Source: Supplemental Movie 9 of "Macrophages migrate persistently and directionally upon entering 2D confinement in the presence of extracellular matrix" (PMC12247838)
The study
The authors load mouse bone marrow-derived macrophages into wells punched in a 1% agarose gel in a glass-bottom dish, film cells moving under the gel, and test how entering this confined space, a surface-bound fibronectin gradient and the Arp2/3 complex (which nucleates branched actin) affect migration.

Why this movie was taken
Wild-type and Arpc2-/- (KO, lacking Arp2/3 function) macrophages were plated together in one well and filmed side by side. Blue dye marks wild-type; green dye marks KO. Some blue dye transfers, so green cells with faint blue count as KO. Grey is relief contrast (20x). The fibronectin (250 µg/mL at the source) spread from a central well and is not shown. This is Zone 2, one field beyond the cell-well edge, on the (−) side, facing away from the fibronectin source. Single panel; images every 10 min, assay filmed for 24 h; no clock printed. Scale bar 100 µm. The gradient's direction is not marked in the frames.

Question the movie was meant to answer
How do wild-type and KO macrophages move under agarose on the side facing away from the fibronectin source, and do they differ?

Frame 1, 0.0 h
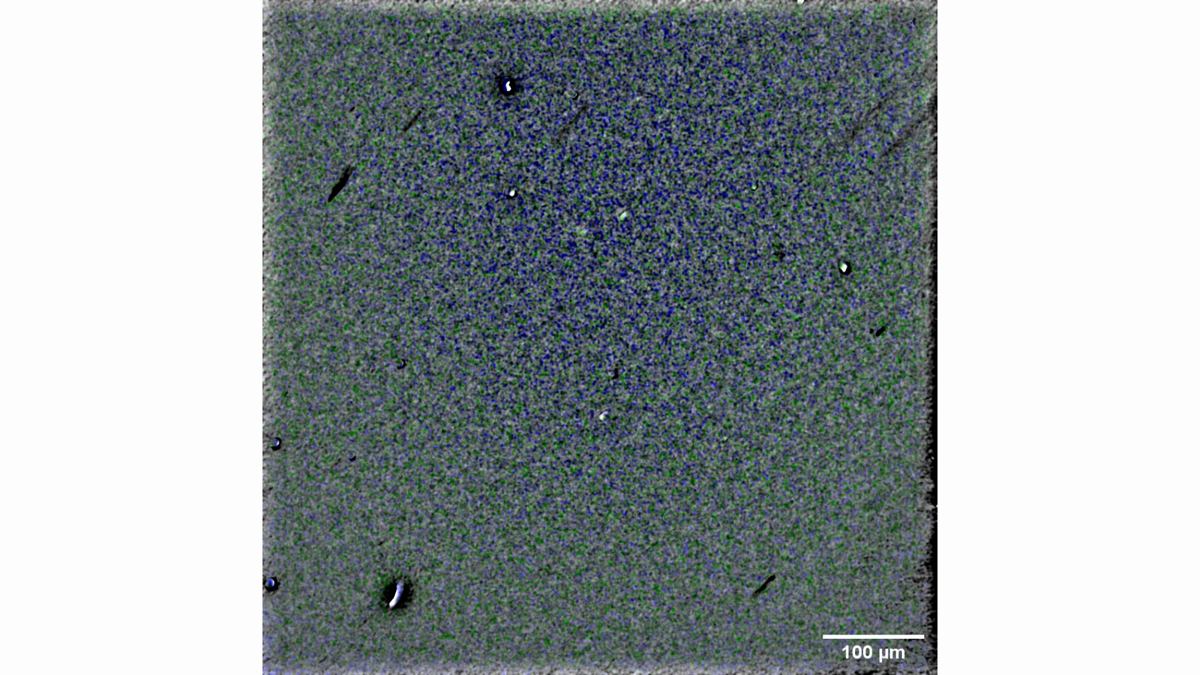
Macrophages from bone marrow crawl by pushing out actin-rich protrusions, gripping the substrate through integrins and pulling the rear forward with myosin. Here they must also squeeze from an open well into the thin space between agarose and glass, lifting or deforming the gel as they go. Wild-type cells can build broad lamellipodia from Arp2/3-branched actin. Arpc2-/- cells lack that branching, and in other work such cells rely more on linear actin, thin protrusions and contractility. Arp2/3-deficient macrophages have also been reported to have altered integrin-dependent responses to matrix, so the two genotypes may read surface-bound fibronectin differently. Mixing them in one well gives both the same gel, and the side facing away from the source asks how far they spread where moving outward means moving down the gradient.

At the start, this confined territory is essentially unoccupied. No spread or polarised macrophage is recognisable, and both dye channels show only background speckle, which should not be read as cells of either genotype. The few compact, refractile bodies could be debris, gel flaws or isolated rounded cells; only later movement would tell. The cells are probably still in or near the well, so the first arrivals will reflect both entry under the gel and migration through it.

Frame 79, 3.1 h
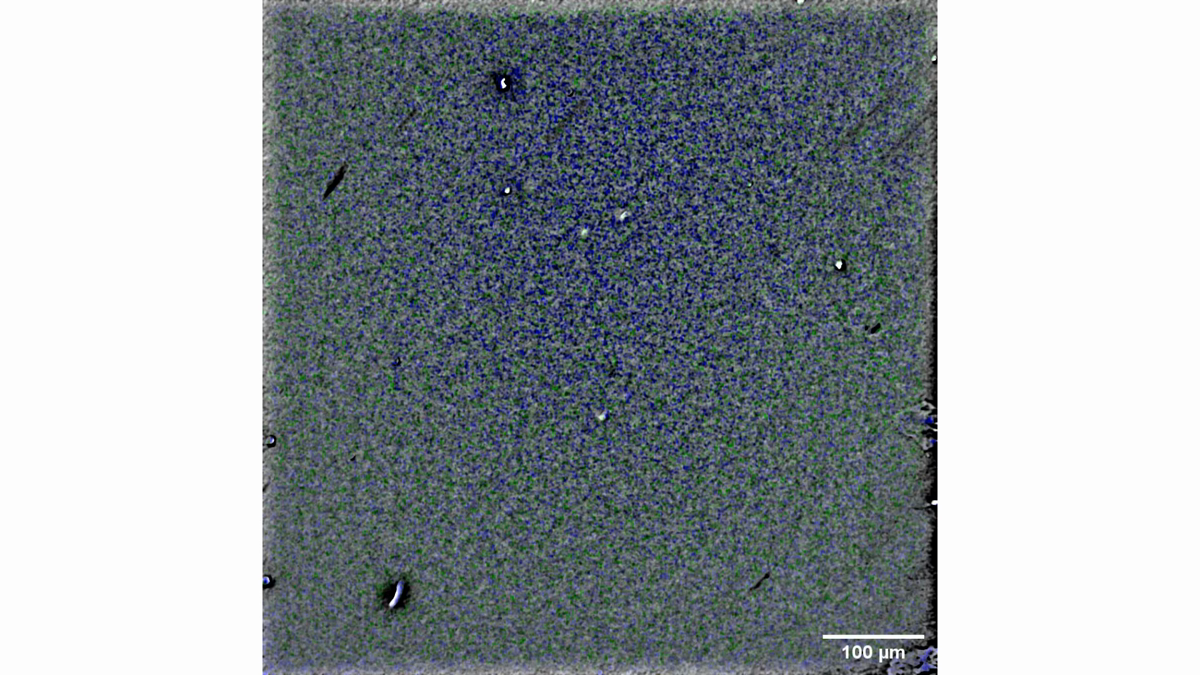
The first macrophages are probably just reaching the border of this confined zone, while its interior stays empty. By 3.1 h, irregular, textured relief has appeared along the margin on the scale bar's side, midway along it and at its lower corner. A similar patch, nearer the lower corner, showed at the margin from about 1.4 to 2.1 h and was gone by 2.2 h, as might happen if a cell probed the edge and withdrew. If these are cells, the well probably lies on that side, and the delay would combine the time needed to wedge under the agarose with the crawl across the first field. The mid-margin relief carries compact wild-type dye signal from about 2.9 h, stronger than the background speckle, but stationary bodies at the opposite margin show some too, so wild type is likely rather than certain.

The compact refractile bodies noted earlier keep their shapes and spacing, shifting only slightly together through drift. They are therefore most likely debris or gel flaws rather than migrating macrophages. No genotype difference can be judged yet.

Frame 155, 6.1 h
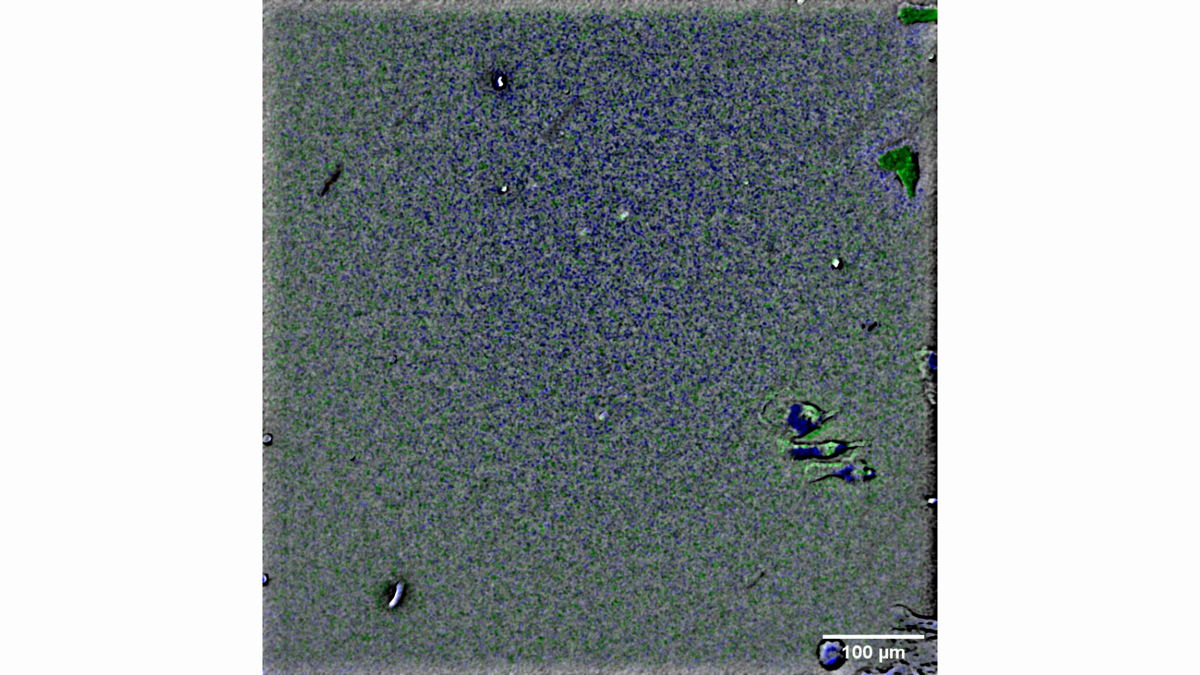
Strongly labelled wild-type macrophages now lead the invasion, confirming that the relief at the margin at 3.1 h marked arriving cells and that the well probably lies on that side. The first such cell enters at about 3.6 h, trailing thin tails, then slows and elongates along the margin from 4.6 to 5.6 h. By 6.1 h it advances again behind a broad, rounded front, consistent with an Arp2/3-built lamellipodium, and two followers come alongside after moving roughly 50-60 µm in half an hour. They may be using gel it loosened, or sharing an entry route or an attractive signal. Outward progress is not steady: an elongated, weakly labelled cell at the lower corner is under the gel even earlier, reaches about 175 µm by 4.6 h, and by 6.1 h a rounded cell there lies only about 120 µm in.

The first KO macrophage noses in at the upper margin at about 5.2 h and is inside by 5.8-6.1 h, compact and angular, with another at the corner above it. Clearly labelled KO cells thus arrive about two hours later here, but so few cells cannot separate slower migration or gel entry from chance.

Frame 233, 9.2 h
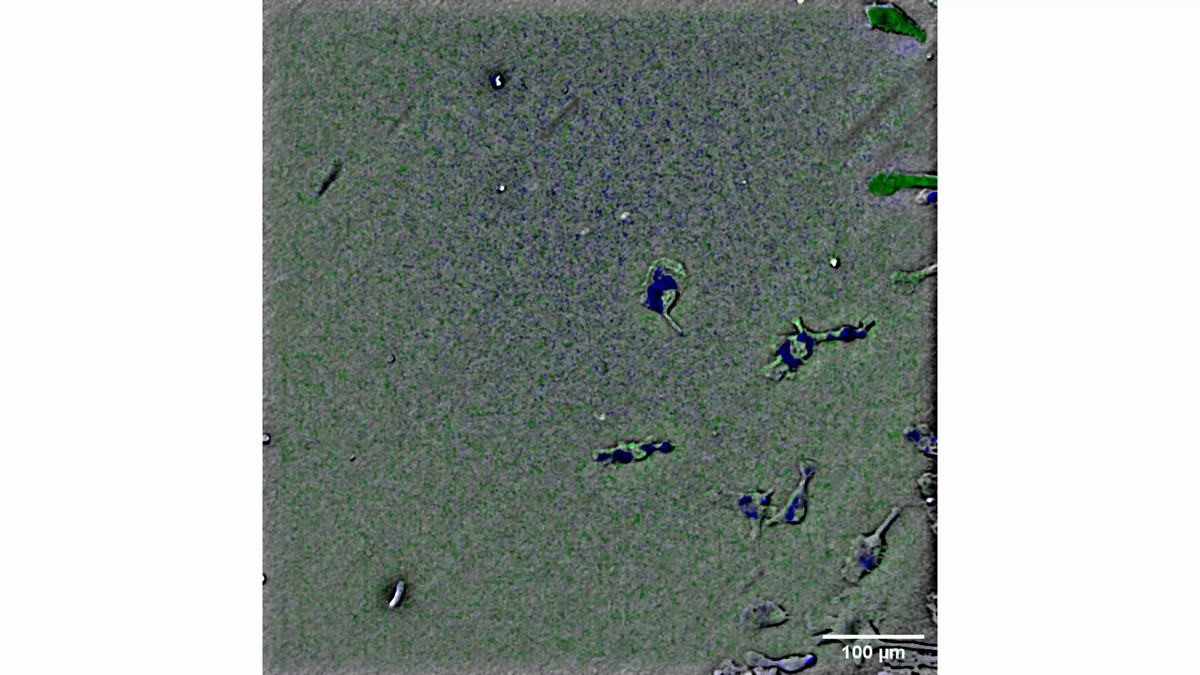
Wild-type macrophages now sustain outward migration, while KO cells stay near the margin. The three wild-type cells that arrived together have separated, so any shared route was brief. The leader veers diagonally and covers about 180 µm at roughly 1 µm/min, usually with a broad, hood-like front and a short tail, as expected of Arp2/3-driven protrusion. Its neighbour goes as far, straight outward, but stays narrow, so a wide front is not needed for progress here. The third lags. Another wild-type cell enters by 6.6 h, then stalls and turns after 8.2 h while a long rear process remains extended, probably because detachment is slow. More weakly labelled, probably wild-type cells spread in from the lower corner.

The two KO positions behave differently. The KO cell inside at 6.1 h withdraws to the margin by 7.1 h, reaches in again at 7.4-7.7 h and is gone by 8.0 h; a KO cell, perhaps another, enters lower down from 8.6 h and is elongated at 9.2 h. The upper-corner KO cell never leaves: after reaching in and shortening several times, it frees its rear from the margin by 8.9 h with its front almost 100 µm in, then shortens. Entry without Arp2/3 is therefore possible, but progress comes in fits, perhaps through unstable protrusion. Only two or three KO cells are visible.

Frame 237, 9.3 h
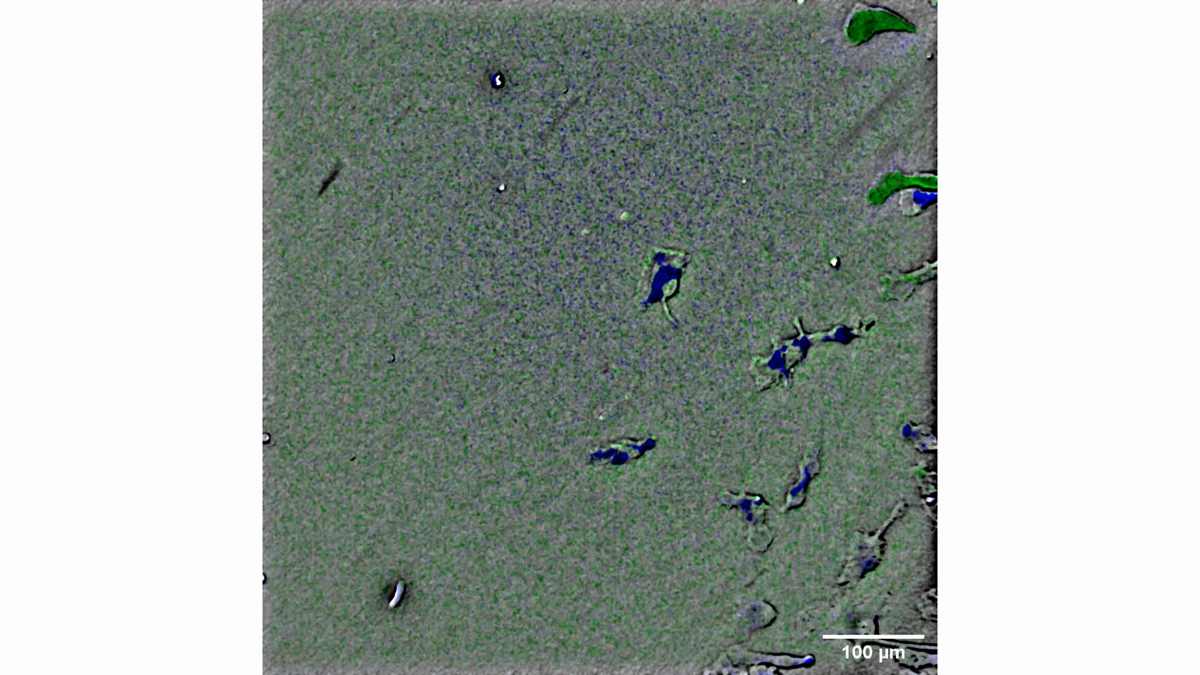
Both genotypes push outward in this ten-minute step. The upper-corner KO cell's front gains about 20 µm and its rear follows by about 10, so it is moving as a whole, not just extending. Protrusion without Arp2/3 is therefore possible here, perhaps through linear actin and contractility. The lower KO cell gains no ground: its front bends toward a wild-type cell entering alongside it behind a clear lamella, possibly through contact or a shared path. Ten minutes cannot show whether either KO cell will persist.

Among the wild-type cells, the leader creeps on as its hood becomes angular and its tail shortens, while the narrow neighbour's rear moves about 18 µm against about 7 at its front. Such rear-led shortening suggests myosin contraction and adhesion release. The stalled cell extends anew, but its rear tip stays anchored as the dye-filled swelling shifts forward, supporting slow detachment.

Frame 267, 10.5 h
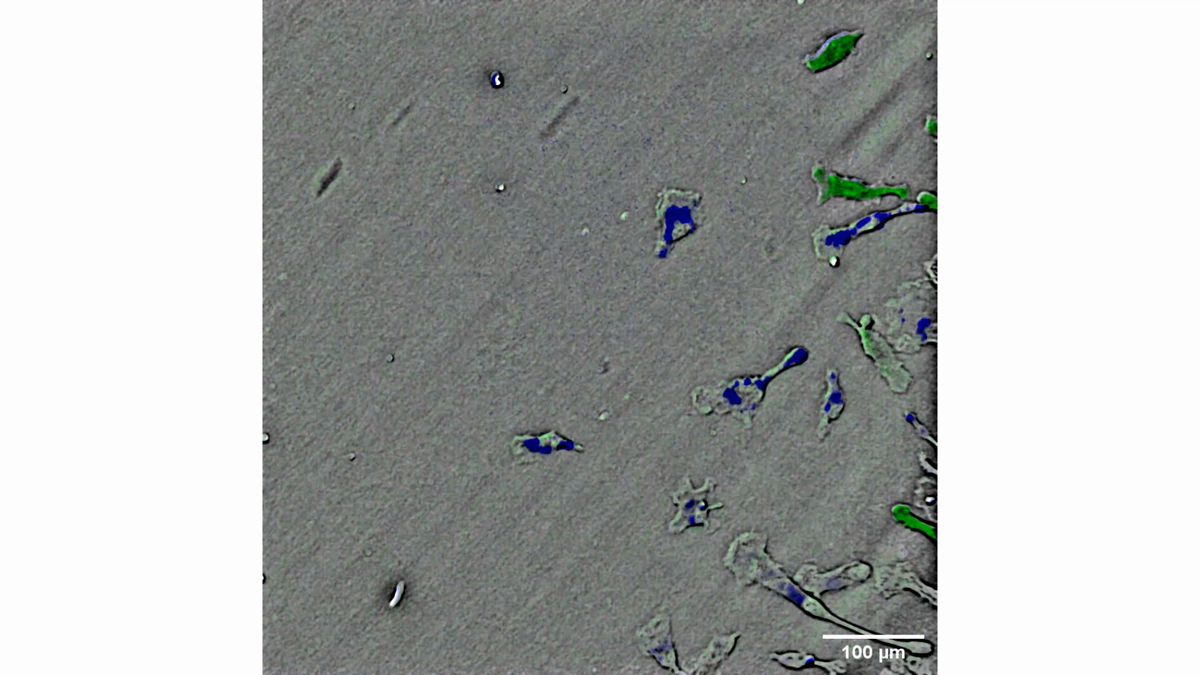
KO macrophages continue outward, so Arp2/3 is not essential for travel here. The upper-corner KO cell moves about 50 µm, and the lower one brings its rear clear of the margin, although the wild-type cell beside it extends its front farther, about 85-90 against 55 µm. More KO cells appear at the margin. A cell with weak KO dye enters by 9.5 h, then from 10.1 h reverses behind a broad new wellward front, so it probably builds that front without Arp2/3.

The formerly stalled wild-type cell advances its front from 9.2 h, but its rear starts to slide only between 9.5 and 9.7 h and then follows steadily, consistent with adhesion release lagging protrusion. The former leader loses its hood by 9.7 h and rebuilds it as its tail retracts, but travels mostly parallel to the margin. Its narrow neighbour, now outermost, keeps about 1 µm/min. Another wild-type cell travels along the margin rather than outward, so wild-type direction is not uniform either. At the lower corner a cell with faint wild-type dye throws out a smooth lobe about 70 µm across at 10.4 h; by 10.5 h it has shrunk to a narrower, textured front, so large protrusions can form and resolve within ten minutes.

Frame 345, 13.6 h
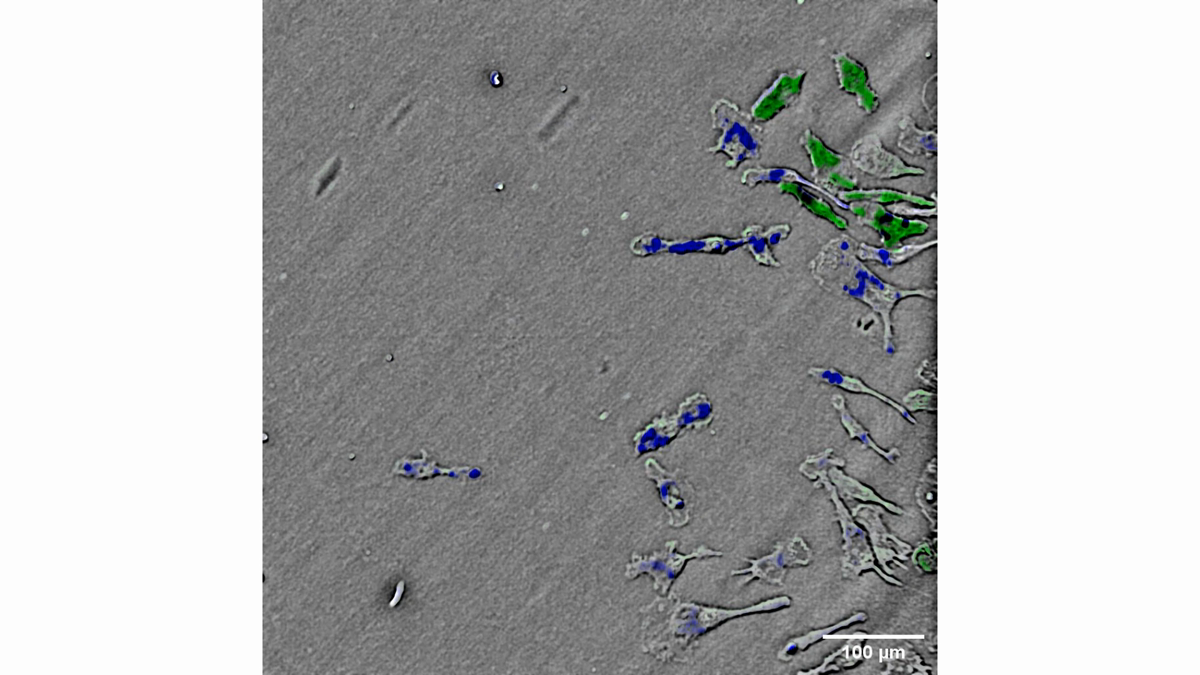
Confined migration here now looks limited as much by keeping a direction as by moving, and the KO cells keep one less consistently. At least five KO cells are under the gel, but none extends beyond about 180 µm from the margin, against about 530 µm for the outermost wild-type cell. Later KO entry explains part of this. The KO advance seen up to 10.5 h does not last: the upper-corner cell stalls after 12.1 h, and the lower one swings its front along the margin, stretches, then pulls back with no net gain. A newer KO cell, which entered at about 11.1 h, does advance about 90 µm in two hours, so motility without Arp2/3 is real.

Wild-type cells vary too. The one that entered beside the lower KO cell keeps about 1 µm/min, while the outermost slows to about 0.6. The former leader turns wellward after 12.1 h, rotating its broad lamella and drawing in its tail. A lamella, probably Arp2/3-built, thus supports steering as well as advance, without enforcing outward travel. KO cells' clustering could reflect a shared entry route or weak dispersal.

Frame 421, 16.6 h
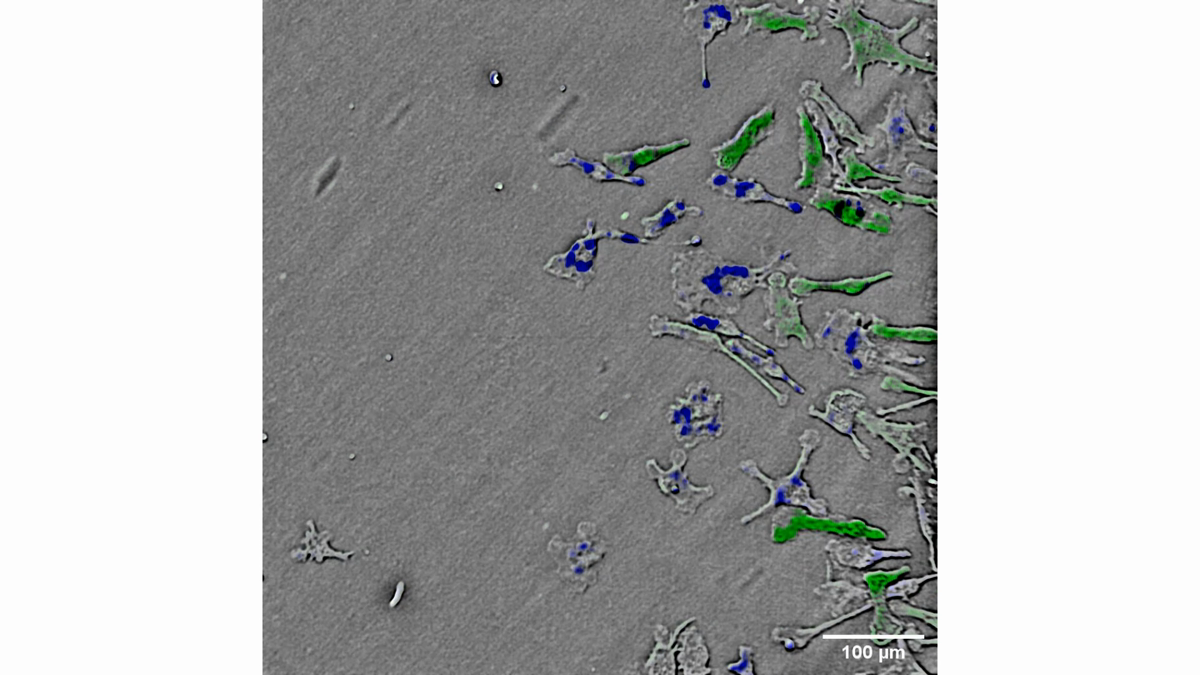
A KO macrophage now keeps pace with wild-type cells, so the earlier KO limit near 180 µm reflected late entry and few cells, not a ceiling. It starts beside a narrow wild-type cell, bends aside, jumps about 60 µm between 14.6 and 15.1 h, shortens, then re-extends. Its front ends about 330 µm from the margin, having gained about 175 µm against roughly 190 µm for that neighbour. Another slender KO cell enters from the lower margin and advances at about 0.8-0.9 µm/min. Cycles of extension and contraction probably move cells without Arp2/3. Most other KO cells still swing or drift near the margin, so persistence looks more variable than speed.

Wild-type steering also varies. A broad-fronted cell carries its lamella outward about 140 µm and another travels along the margin, while a third sprouts lobes all around after 15.1 h and gains nothing, as expected when no front dominates. The outermost wild-type cell becomes branched yet keeps about 0.8 µm/min. Its dye, held mainly in the tail tip, fades from view as the tail is drawn in between 14.1 and 15.7 h. It stands alone and can be followed throughout, so it is still a wild-type cell; for cells never seen with dye, genotype stays unknown.

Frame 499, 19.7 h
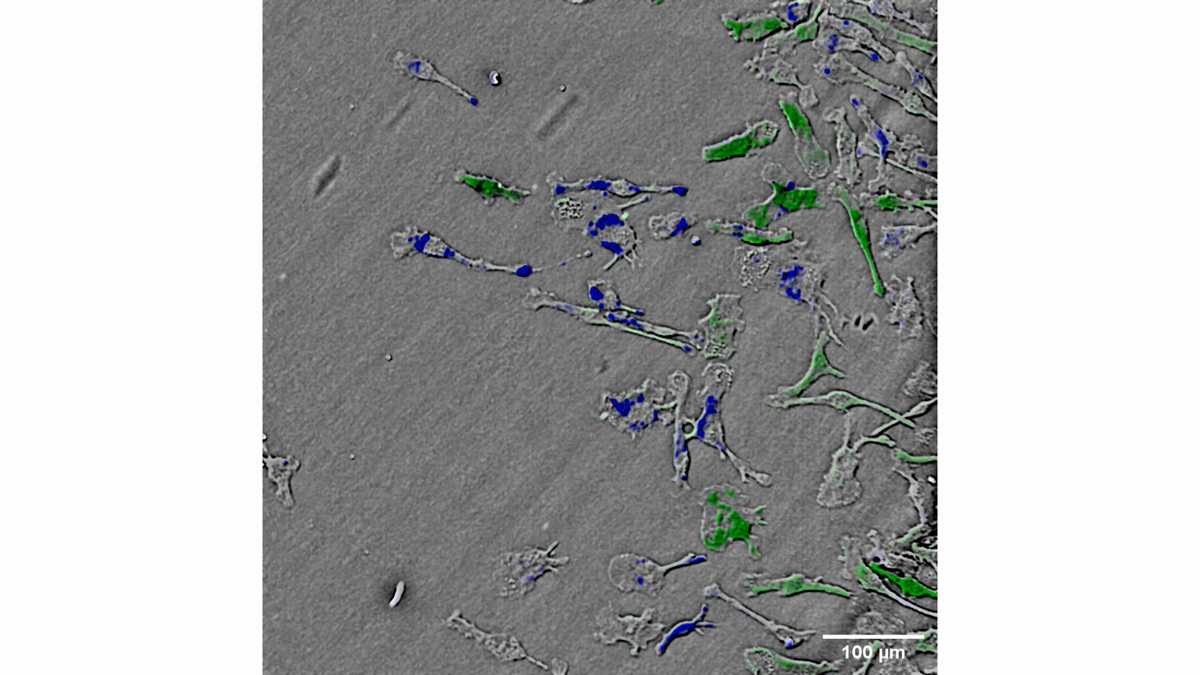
Persistent outward migration without Arp2/3 is now well supported in individual cells. The leading KO cell gains about 145 µm outward, close to its two outermost labelled wild-type neighbours (about 145-150 µm), and reaches roughly 475 µm from the margin. It elongates through 18.7 h, then shortens as its rear advances more than its front between 19.2 and 19.7 h, consistent with linear-actin extension followed by myosin-driven retraction. The lower KO cell also pulls its rear in, but becomes broad and fringed, so spreading alone does not identify Arp2/3 activity. Other KO cells advance slowly, hover in place or turn along the margin, so variable persistence still distinguishes the leaders.

Wild-type stalling is reversible: the many-lobed cell rebuilds an outward front and gains about 65 µm, while the star-shaped cell retracts arms, forms a lamella and moves alongside it. Another wild-type cell stretches a long tail and thin thread, suggesting adhesion release lags protrusion. The outermost wild-type cell, now almost without visible dye, crosses the field's edge at about 18.5 h, so visible distances now underestimate wild-type travel; part of it comes back into view by 19.4-19.7 h.

